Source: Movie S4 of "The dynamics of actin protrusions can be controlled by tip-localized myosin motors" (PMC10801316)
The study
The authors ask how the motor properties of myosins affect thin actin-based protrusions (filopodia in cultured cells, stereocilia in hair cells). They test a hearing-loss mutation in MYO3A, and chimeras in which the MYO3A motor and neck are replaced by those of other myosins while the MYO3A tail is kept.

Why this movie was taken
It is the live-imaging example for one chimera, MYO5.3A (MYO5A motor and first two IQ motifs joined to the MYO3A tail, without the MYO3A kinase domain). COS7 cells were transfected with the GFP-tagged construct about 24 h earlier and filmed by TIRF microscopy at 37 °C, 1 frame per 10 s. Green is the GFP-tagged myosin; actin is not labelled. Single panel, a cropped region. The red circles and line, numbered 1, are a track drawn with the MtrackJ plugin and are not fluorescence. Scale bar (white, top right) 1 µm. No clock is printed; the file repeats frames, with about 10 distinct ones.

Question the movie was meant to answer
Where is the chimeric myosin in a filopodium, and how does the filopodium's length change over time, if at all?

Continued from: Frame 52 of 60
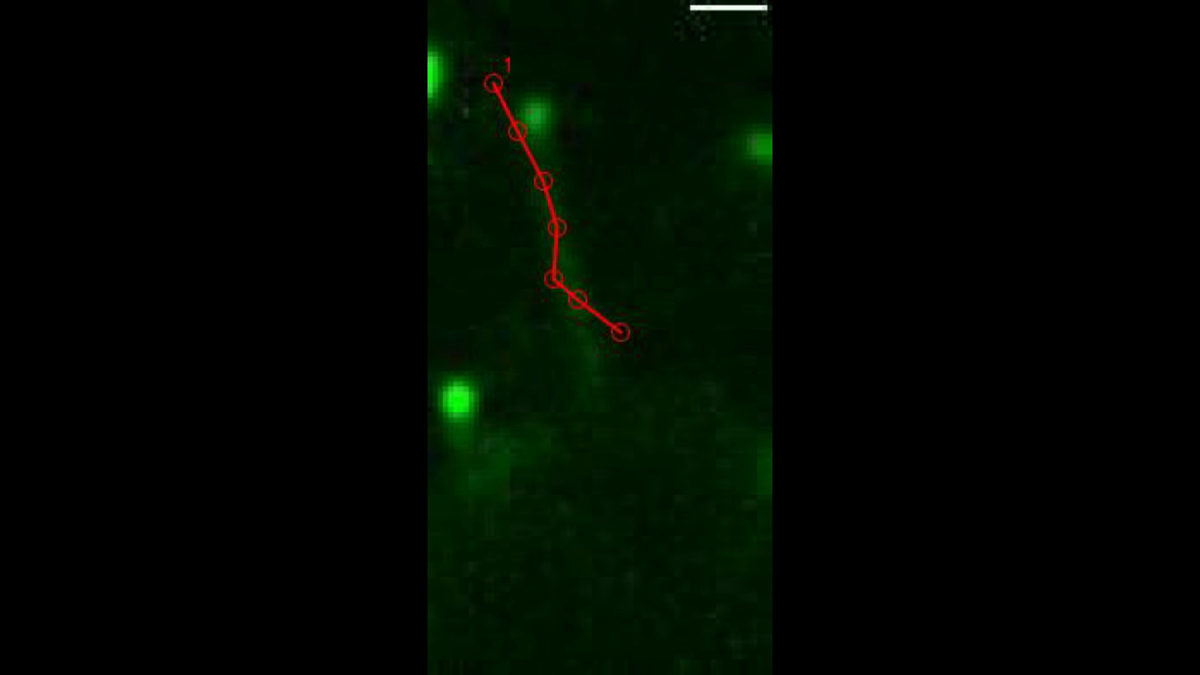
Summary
A filopodium lengthens when actin assembly at its tip outpaces retrograde flow and disassembly. MYO5.3A, with its barbed-end-directed motor, can collect at that tip. Times assume 10 s per distinct frame. At 0 s the chimera formed a compact cluster at the cell margin. By 10–20 s it filled a short, growing rod, and from 30 to 50 s it concentrated toward the advancing tip while the shaft dimmed. The tracked end advanced about 3.7 µm net in 60 s, averaging roughly 60 nm/s; some early displacement was sideways swinging. The tip cluster nearly vanished at 60 s while most of the shaft kept its signal, then reappeared by 70 s in the same place, about 4 µm from the base, probably after the tip left and re-entered the TIRF field. Growth then stopped: the tip swung sideways by 80 s and probably withdrew slightly by 90 s. The neighbouring cluster shifted only slightly throughout but roughly doubled in brightness, so protrusions behaved independently of one another.

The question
The chimera sits mainly at the filopodium tip, with weaker, variable signal along the shaft. The filopodium grew from almost nothing to about 4 µm over roughly 60 s, then paused and probably shortened slightly to about 3.5 µm. The movie answers this partly. Tip localization and elongation are clear in frames 16–28; early localization (frames 4–10) is more spread out. Growth to the last tracked point (frame 34) rests on a faint spot, but the cluster's return to that spot at frame 40 supports it. Late shortening (frames 46–52) is small and could partly be tilt. Without an actin label or control, one filopodium cannot show that the chimera drove growth.

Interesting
1. The tip stayed loaded after growth stopped (frames 40–52), and the neighbouring short protrusion about doubled its signal over 90 s without lengthening. Motor occupancy may therefore be insufficient for elongation, with actin supply or a polymerase limiting instead. The companion MYO10.3A and MYO15.3A examples also keep a bright tip cluster after extension ends, so this is not peculiar to the MYO5A motor. I am fairly confident of the uncoupling, not its cause; closer TIRF contact could explain some brightening. Co-imaging actin and a formin or VASP could test it.

2. The chimera changed from filling the rod to capping the tip as the filopodium lengthened. Motors may catch up with the barbed ends while shaft motors are depleted. How they do so is open, because the chimera lacks MYO5A's coiled coil and may depend on the tail's actin-binding site to stay on the bundle. Confidence is moderate, because TIRF contact also changes brightness. Single-molecule tracking, or photobleaching the tip and following recovery, alongside a membrane marker, could separate these explanations.

3. Nearby clusters behaved differently: the bright neighbour stayed put, while the far-edge cluster moved about 0.8 µm cellward between frames 40 and 52 (nearly 40 nm/s). Between frames 34 and 40 its shaft swept sideways with it, and later the shaft was too faint to follow, so swinging and retraction cannot be separated. Local assembly and flow may still set each filopodium's fate more than motor amount, but confidence is low. Actin speckle imaging across many filopodia could relate flow, motor intensity and length change.

